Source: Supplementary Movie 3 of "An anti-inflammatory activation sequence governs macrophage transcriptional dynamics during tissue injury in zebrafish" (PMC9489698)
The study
The authors use the antibiotic neomycin to kill sensory hair cells in neuromasts, the small sense organs of the lateral line along the body of zebrafish larvae. They study the macrophages around this injury with live imaging and single-cell RNA sequencing.

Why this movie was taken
It is part of the basic description of macrophages around neuromasts during hair cell injury. It is a single-panel zoom from Supplementary Movie 2, a recording of a living, anaesthetised larva (5 days old in this paper's experiments) with neomycin added. Blue is mpeg:GFP, used to mark macrophages (the line is listed as labelling immune cells); red is myo6:lck-mScarletI, a reporter in hair cells. The parent movie is a maximum projection of a z-stack of about 30 µm, one image per minute for two hours; the methods say recordings began 10 min after neomycin was added. This file has 93 frames; which part of the two hours they cover is not stated. No clock or scale bar is visible in the frames checked.

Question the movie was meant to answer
What do macrophages near a neuromast do, if anything, while its hair cells are exposed to neomycin?

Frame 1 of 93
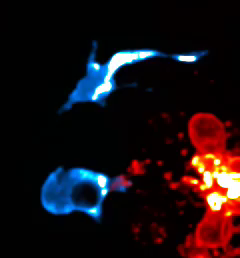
A lateral line neuromast is a small sense organ in the skin: mechanosensory hair cells, ringed by unlabelled support cells, detect water flow through apical bundles. Neomycin enters hair cells largely through their mechanotransduction channels and is known from other work to kill them within minutes to hours, most within about one hour of exposure (PMC11602426). Macrophages live nearby and can clear dying cells; the movie asks whether these ones respond.

The hair cells still form a cluster, their membranes outlined by lck-mScarletI. Several bodies are rounded and intact around an intensely labelled centre, probably where apical membranes converge, though compacting dying cells could add to it. Reporter-positive specks lie scattered outside the cluster, probably shed membrane or hair cell debris. The wider parent recording has run for almost an hour here and first shows such specks about 30 min in, so injury is well under way.

Two mpeg:GFP cells, presumably macrophages, sit at the periphery in different states. One is stretched, with thin processes, one long and arching past the neuromast, as in a cell probing tissue. The other is compact and holds a large GFP-free compartment. This is probably a phagosome: about eight minutes earlier, in the parent recording, this cell cupped a faded, speckled piece of hair cell, and the cargo's mScarletI has since largely disappeared. Its short protrusion toward the neuromast overlaps hair cell material, suggesting contact or early uptake, although the projection could superimpose separate depths.

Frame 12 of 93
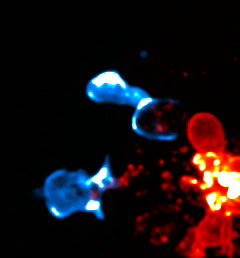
The stretched macrophage has switched from probing to what looks like phagocytosis. It sends a new process toward the neuromast, which reaches the mScarletI specks, forks, and within the last few frames spreads into a thin cup around a rounded GFP-free space dotted with faint mScarletI. Meanwhile its long arching process and trailing extension retract, so the cell probably redirects membrane and cytoplasm to the new front. Actin-driven extension along engaged receptors builds such cups in other phagocytes. The target is probably a dying hair cell or large fragment, since the specks lie inside it; some earlier "scattered" specks may therefore belong to dim, rounded bodies. The cup is still open toward the neuromast, so engulfment is incomplete.

The compact macrophage keeps its contact, making chance overlap less likely. Its large vacuole gives way to smaller dark compartments, while mScarletI appears nearer its body between two GFP-rich arms, consistent with uptake. The neighbouring intact hair cell is spared, suggesting selective clearance.

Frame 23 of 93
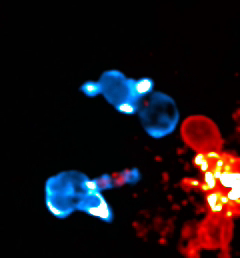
The stretched macrophage completes engulfment and probably starts processing its cargo. A thick GFP-rich mass gathers at the cup's open side, against the intact hair cell, and within a few frames a continuous rim surrounds the cargo while GFP-rich cytoplasm piles up at the neck. This fits lips meeting and probably sealing, followed by cytoplasm flowing back. The neck then shortens, drawing body and phagosome together. Next, GFP-positive partitions cross the compartment, it shrinks slightly, and its mScarletI specks dwindle to one. Acidification and proteolysis could explain the loss, as in phagosomes elsewhere, though overlying cytoplasm or movement out of the imaged depth could contribute. The hair cell it touched stays intact, strengthening the case for selectivity.

The compact macrophage withdraws its rear process and extends an arm along the string of specks, which stay in that arm; the earlier hint of uptake into its body is not yet borne out. Late on, it pushes out a second, broad protrusion, angled toward another speckled, dim body that remains unengulfed.

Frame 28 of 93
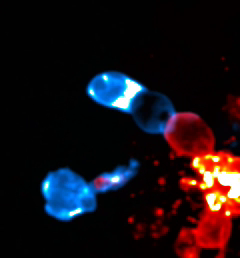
The stretched macrophage now engages the hair cell it had seemed to spare. A small GFP-positive process buds from the far side of its phagosome, reaches that cell within about two frames, and spreads as a thin GFP layer over its near face. The hair cell bulges toward the contact, then shifts outward as a whole, so the macrophage may be pulling on it, although swelling or extrusion of an injured cell could contribute. Selectivity for fragmented cells therefore looks weaker, unless this cell is already dying and displaying "eat-me" signals, which neither reporter shows. Engulfment is not yet visible.

Its first phagosome persists, but the last mScarletI speck disappears, consistent with continued processing. The GFP partitions also fade, so they were probably overlying cytoplasm. The rear process retracts and GFP-rich cytoplasm bridges the neck, perhaps supplying the new front.

The compact macrophage withdraws its broad protrusion without taking the speckled body. Its arm keeps its grip, and mScarletI collects near the arm's base, suggesting inward transport.

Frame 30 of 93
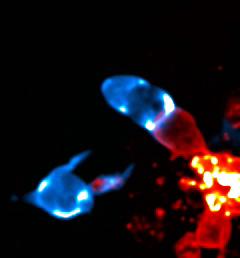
The stretched macrophage commits to the second hair cell. Its thin GFP layer first spreads into a cup reaching along both flanks of that cell. In the next frame the GFP-rich cytoplasm leaves the old neck and reappears as two wedges flanking the new contact, while the rear body moves forward. This supports the earlier guess that neck cytoplasm supplies the new front; it probably flows around the first phagosome, pushed by rear contraction.

The hair cell's near end shifts toward the macrophage while its other end tapers into the cluster, as if pulled against an anchor. A small mScarletI patch lies on the macrophage side of the GFP band, either a tilted cup rim or membrane being pinched in. Engulfment remains partial.

A third GFP cell, lying on the opposite side of the neuromast, pushes a faint sheet across to a dim, speckled body beyond the second hair cell but does not enclose it. The hair cells are therefore being probed from more than one side.

The compact macrophage extends a new slender process beside its loaded arm, and a broad rear process appears and largely retracts, suggesting continued probing. The mScarletI stays at the arm's base, so entry into the body is still unproven.

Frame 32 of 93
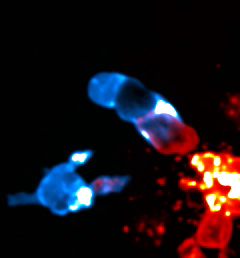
The stretched macrophage draws the second hair cell away from the neuromast as it swallows it. In the next frame, 30 seconds later, the hair cell's tapered attachment narrows to almost nothing, its far end rounds up, and a gap with small mScarletI specks opens at the cluster's edge. The macrophage's rear moves back at the same moment with the cell in its cup, which favours pulling, though a dying cell loosening its own junctions could have made release easier. Faint mScarletI still bridges the gap at frame 32, so a thin tether may persist; the specks may be torn membrane.

The GFP-rich wedges first merge into a bar behind the cargo, then most of that cytoplasm shifts along one flank, with a small pool on the other, as the cup covers over half the cell. Cytoplasm also clears from over the first phagosome, leaving a round, dark compartment between rear body and new cup. The far end is still uncovered, so closure is incomplete.

The compact macrophage gathers GFP-rich cytoplasm at its loaded arm's base and extends a rear process, but the mScarletI stays in the arm.

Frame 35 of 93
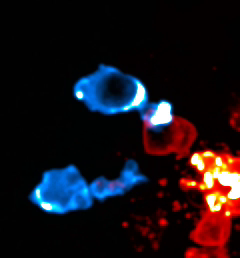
The stretched macrophage fails to close its cup and loses ground on the second hair cell. Its flanking cytoplasm first slips back toward the neck, then rallies as a GFP-rich mass with a sheet over the hair cell's near half. A frame later the sheet has largely withdrawn: the body rounds around the first phagosome and draws away, leaving a thin neck to a GFP-rich knob gripping the hair cell. Cortical contraction probably overpowers the cup's extension against a large target that is still tethered. The hair cell becomes two-lobed and shows a short stalk toward the cluster, so it is either still attached or has touched the cluster again.

mScarletI membrane, briefly ringed by GFP, remains drawn into the knob's base. This could be nibbling (trogocytosis) or simply stretched membrane; no separated piece is visible.

The compact macrophage withdraws its slender and rear processes while GFP-rich cytoplasm shifts rearward. Its loaded arm instead lengthens and forks toward the neuromast, its mScarletI still outside the body, which weakens the case for inward transport.

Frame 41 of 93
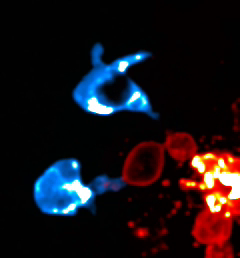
The second hair cell escapes the stretched macrophage and then balloons toward the compact one. The gripping knob first thins, slips off, and retracts. The drawn-in mScarletI membrane leaves the macrophage as it detaches, so it was probably stretched rather than nibbled. A small GFP-poor compartment forms at the neck but shows no mScarletI. The first phagosome persists, while GFP-rich cytoplasm moves rearward and into new processes directed away from the neuromast.

Around release, the hair cell puts out a bleb that outgrows its shrinking body within four frames, leaving a narrow waist. Internal pressure probably drives cytoplasm through a weakened cortex, as in injured cells elsewhere, so some earlier shape changes I credited to pulling may have been blebbing.

The compact macrophage draws its arm's fork into a single tip that meets the bleb. Its GFP-rich cytoplasm shifts from the rear to the arm's base, beginning before clear contact. It may be sensing the bleb or tugging on it, but no cup has formed.

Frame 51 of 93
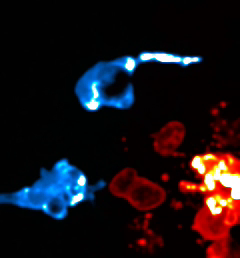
The ballooned bleb pinches off from the second hair cell: by frame 42 the narrow waist is gone, leaving a smaller body and a free, membrane-bounded fragment. The compact macrophage's arm tip still touches the fragment's far end at that moment, and the fragment is drawn to a point there, so a gentle tug could have helped the split. Contact is then lost, apart from a brief touch around frame 50, yet the fragment goes on stretching, bending and constricting into two lobes. Remaining actomyosin contractility, pressure shifts or tissue motion could drive that, which strengthens the case that some earlier deformation was intrinsic. Which piece holds the nucleus is unknown.

The compact macrophage withdraws its loaded arm instead of engulfing the fragment. Faint mScarletI moves toward the body as the arm shortens and appears briefly inside it at frame 49, making uptake more plausible, though it is not seen at frame 51. GFP-free compartments multiply and a thick rear process extends away. A brief, cup-like probe toward the fragment fails to take hold.

The stretched macrophage disengages too, moving GFP-rich cytoplasm from its rear into a lengthening process that passes beyond the hair cells. Its phagosome's rim thins to an apparent gap, probably drained cytoplasm rather than reopening.

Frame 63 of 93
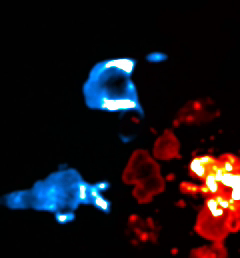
The stretched macrophage abandons its outward search and starts a second engulfment. Its long process first sends a side branch, at frames 56-58, toward a dim, speckled body that has drifted outward from the far side of the cluster; the branch stops short and vanishes within a frame. A thin process from the cell body likewise reaches toward mScarletI specks at frame 55 and withdraws. Between frames 59 and 61 a new cup wraps one of those specks together with a larger, dim space, probably another fragmented hair cell or a large piece of one. Such quick uptake, within about a minute and after the failed attempt on the intact-looking cell, suggests that free, fragmented targets are easier to take. The cup's far rim is still faint, so sealing is unproven.

Its long process meanwhile thins until only a dimming distal piece remains, while GFP-rich cytoplasm gathers beside the first phagosome and at the new cup's base, probably recycled to the new front. That phagosome's rim is continuous again, supporting drained cytoplasm rather than reopening.

The detached fragment keeps changing lobes, largely independent of macrophage contact. The compact macrophage's slender process reaches it around frame 59, pulls back, then re-forms as a GFP-rich fork short of it: repeated probing without uptake.

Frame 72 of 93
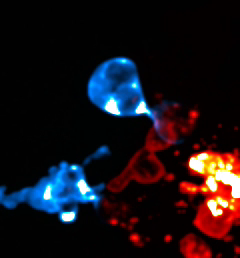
The stretched macrophage completes its second engulfment and almost at once begins a third. The cup draws its cargo inward, a GFP-rich cap gathers at the outer lip by frame 66, and by frame 69 a continuous rim encloses the mScarletI speck beside the first phagosome, so sealing is now likely. GFP-rich cytoplasm then collects at the front, and between frames 71 and 72 a thin cup spreads over the large speckled body while the macrophage rounds up and withdraws its other process. Stored membrane and rear contraction could supply such rapid growth. This again points to fragmented cells as easier targets.

The compact macrophage's process reaches the detached fragment around frame 69, and the fragment then extends a finger from that side. Pulling is plausible, but another bleb would look similar. The fragment again abuts the smaller body, so complete separation is less certain. A second speckled body shifts against this macrophage, where a faint GFP edge may be an early cup.

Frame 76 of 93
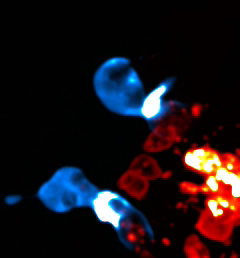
The compact macrophage finally commits to phagocytosis. The faint GFP edge noted earlier was a real cup: it wraps the adjoining speckled body almost completely by frame 74, then its lips run on over a second patch of specks. GFP-rich cytoplasm arrives after this thin membrane front, beading at the cup's base before filling it at frame 76, as the cortical GFP spots fade, the body smooths, and the rear process retracts to a thread and detached-looking tip. Rear contraction probably drives this redistribution. The far end remains open, and cytoplasm overlying the first cargo leaves its sealing uncertain.

The macrophage also withdraws its process from the detached fragment, whose finger shortens into a rounded lobe. Release from pulling or bleb retraction would both fit. A gap again separates the fragment from the smaller body.

The stretched macrophage's third engulfment slows: one lip recedes while GFP-rich cytoplasm surges into a process along the opposite flank. Its second phagosome's mScarletI speck is no longer visible, consistent with processing.

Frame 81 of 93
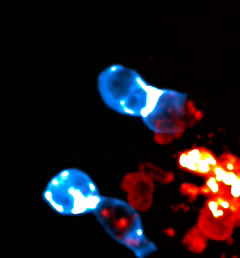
The compact macrophage carries its cup almost to completion. Its lips run past the speckled cargo as an open-ended tube, with specks still lying at the mouth at frame 80, and then draw together into a narrow tip, leaving a GFP rim along both sides of the mScarletI specks. The mouth is not clearly shut, so closure remains unproven. Around frames 80-81 GFP-rich cytoplasm drains from the cup's base into the body, filling spaces between older vacuoles and forming cortical patches. Similar backflow followed the stretched macrophage's first closure, but here it comes before closure is evident. The detached-looking rear tip is drawn in and absorbed, so its thread was probably intact.

The stretched macrophage overreaches. By frame 77 a thin lobe caps distant bright specks, but it is lost by frame 79, leaving them outside. Its GFP-rich cytoplasm swings along the flank beside the second hair cell's remaining body, then returns to the neck as a thin cup re-forms. By frame 81 that cup also overlaps this body, probably a renewed attempt, though projection could superimpose them.

Without macrophage contact, one lobe of the detached fragment collapses as the other enlarges, consistent with internal pressure shifting contents.

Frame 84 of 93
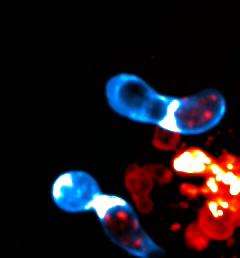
The stretched macrophage now encloses its third and largest target. Its GFP-rich cytoplasm first runs along one flank at frame 82; a thin cup then surges over the speckled body, leaving one bright speck outside at frame 83. By frame 84 a continuous rim surrounds the cargo, including the distal specks, so closure is likely though sealing is unproven. The earlier overreach was therefore only a setback. The second hair cell's remaining body stays outside as a compact ring, so its earlier overlap was superposition or another failed grip. Both older phagosomes persist, showing this macrophage can take new cargo before clearing the old.

The compact macrophage is still working on its cup: at frame 82 a GFP-rich constriction divides it, with specks beyond under only a faint rim. The cell may be squeezing its cargo, or wrapping two pieces in turn. The constriction then disappears, GFP-rich cytoplasm collects at the neck, and the rim again tapers around the specks.

The detached fragment buds a small rounded lobe without clear macrophage contact, again suggesting blebbing.

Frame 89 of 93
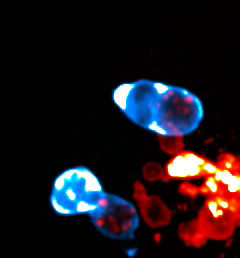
The stretched macrophage consolidates its third, largest meal. Its neck shortens until the bent cell becomes a compact ovoid, pressing the new cargo against the older phagosomes. The GFP-rich wedge first splits along both flanks, then by frame 88 a GFP-rich cap appears at the rear, repeating the backflow seen after earlier closures and strengthening the case for sealing. mScarletI specks change position within the cargo, suggesting fluid or loosely packed contents. The second hair cell's body remains outside; a faint mScarletI streak overlapping the macrophage at frame 89 could be contact or superposition.

The compact macrophage now probably closes its cup too. Its distal extension narrows to a thread ending in a hollow lobe, then shrinks to a separate-looking tip, while GFP-rich cytoplasm leaves the neck and fills spaces between body vacuoles at frame 87.

The detached fragment appears to divide: one rounded lobe separates, while the recent bud enlarges as its parent lobe shrinks. This favours pressure-driven transfer of contents over macrophage pulling.

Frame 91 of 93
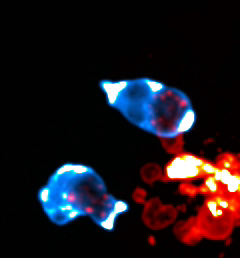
The compact macrophage hauls its cargo into its body, completing what looked like a stalled meal. At frame 90 its brightest mScarletI speck passes through the neck into the body beside a new dark compartment; 30 seconds later a continuous, speckled phagosome spans body and widened neck. Cortical contraction probably squeezes the soft cargo inward. Displaced cytoplasm appears as two small GFP-rich patches on the far rim, then grows into two lobes joined by a band, and the separate-looking tip is no longer visible, probably reabsorbed. Cytoplasm beyond the cargo strengthens the case for closure.

The stretched macrophage likewise gains a GFP-rich cap beyond its third cargo, while one flanking wedge disappears by frame 91. Its rear sharpens into a short process away from the neuromast, perhaps the start of renewed exploration. The second hair cell's body remains outside, with less overlap, so the earlier streak was not the start of uptake.

The detached fragment's elongated lobe rounds up and nearly separates without visible macrophage contact, while the larger part becomes lobed, consistent with continuing self-driven fragmentation.

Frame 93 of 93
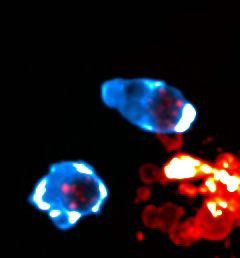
The compact macrophage finishes bringing its meal inside. The neck disappears within one frame, and by frame 92 the bent, elongated compartment has become a nearly round phagosome with mScarletI specks inside. Cortical contraction probably shortens the neck while membrane tension rounds the soft cargo. The GFP-rich lobes beyond the cargo first merge into a crescent, which thins by frame 93 as more GFP gathers on the opposite side. This backflow and the continuous rim support closure, though neither proves membrane sealing.

The stretched macrophage replaces its pointed rear with a blunt lobe as the GFP-rich wedge there drains and the cap facing the neuromast remains. My suggestion of renewed exploration is therefore not supported; cytoplasmic redistribution is more likely. Its third cargo stays speckled, so digestion is incomplete.

The detached fragment elongates and becomes two-lobed, still uneaten. The movie therefore ends with clearance under way: both macrophages are loaded, but hair cell material remains outside.

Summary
Neomycin enters hair cells largely through their mechanotransduction channels, and macrophages can clear those that die. The clip matches the parent recording frame for frame. By that recording's clock, frames are 30 seconds apart (its caption says one minute) and the clip runs from 59.5 to 105.5 min, so it lasts about 46 min. Hair cells had been breaking up for roughly half an hour, and the compact macrophage had already engulfed hair cell material.

The stretched macrophage enclosed a speckled body by frame 23 (about 11 min). It then gripped an intact-looking hair cell around frames 28-35, failed to swallow it and lost it by frame 41. That cell ballooned, and a large piece pinched off by frame 42. The macrophage took a second speckled target by about frame 69 and a third, larger one by frame 84 (about 41 min).

Within the clip the compact macrophage mostly probed until about frame 72, then wrapped a speckled body and drew it inside by frame 93. Thin cups advanced first and GFP-rich cytoplasm followed, often flowing back around apparent closure. Both macrophages ended loaded, while hair cell fragments remained outside.

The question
Both macrophages probe, grip and engulf hair cell material while the larva is in neomycin. The movie answers what these cells do clearly, but only partly explains why. The best evidence is the cup of frames 12-23, the failed grip of frames 28-41, the third engulfment of frames 72-84, and mScarletI specks inside both GFP-positive cells at frame 93. Continuous rims and cargo moving with the macrophages make superposition unlikely, though they do not prove membrane sealing. Engulfment of hair cell debris after neomycin has been reported independently (PMC7820375). The paper's Supplementary Movie 5 pairs an untreated trunk with a neomycin-treated one: GFP around the central neuromast stays low without neomycin but roughly doubles over the first 72 min with it. That supports a response to injury, but it is one larva per condition and does not resolve engulfment. With two macrophages in full view, a third only glimpsed, and no death marker, this clip cannot show that neomycin triggered each act, that every target was dying, or that engulfment helps the neuromast. In that other study, depleting macrophages changed hair cell recovery only slightly (PMC7820375).

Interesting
1. In the clip, macrophages swallowed dim, speckled bodies but not the membrane-outlined hair cell or its large fragment. Such bodies can be hair cells that have lost their outline: earlier in the parent recording a hair cell piece faded to specks over about three minutes and was then engulfed. The preference is not absolute, because after the clip, near 118-120 min, the compact macrophage closes GFP around a small membrane-outlined piece. Late "eat-me" signals, weaker anchorage, softer cargo or smaller size could explain the pattern. Neomycin rapidly exposes phosphatidylserine on hair cells' apical surfaces (PMC7820375), so that signal alone may not distinguish targets. I am moderately sure of the pattern, but it rests on few targets. Imaging annexin V and calcium reporters in hair cells, or blocking phosphatidylserine recognition, would test it.

2. GFP-rich material trails the cup's front and reverses around apparent closure. This could be contraction-driven cytoplasmic flow that supports engulfment. I am fairly sure of the movement, less of the cause: bright patches may mark thickness or partly the nucleus, though several appear at once. Nuclear, F-actin and myosin reporters with volumetric imaging, plus local myosin inhibition, would help.

3. The hair cell's large fragment kept blebbing and dividing (frames 42-93), mostly without visible macrophage contact; brief touches occurred around frames 42, 50, 59 and 69-74. Intrinsic pressure or contractility might break cells into edible pieces. I am moderately confident; pulling during those touches and unlabelled support cells could contribute. Macrophage ablation, hair-cell-specific ROCK inhibition and support cell labelling would separate these explanations.

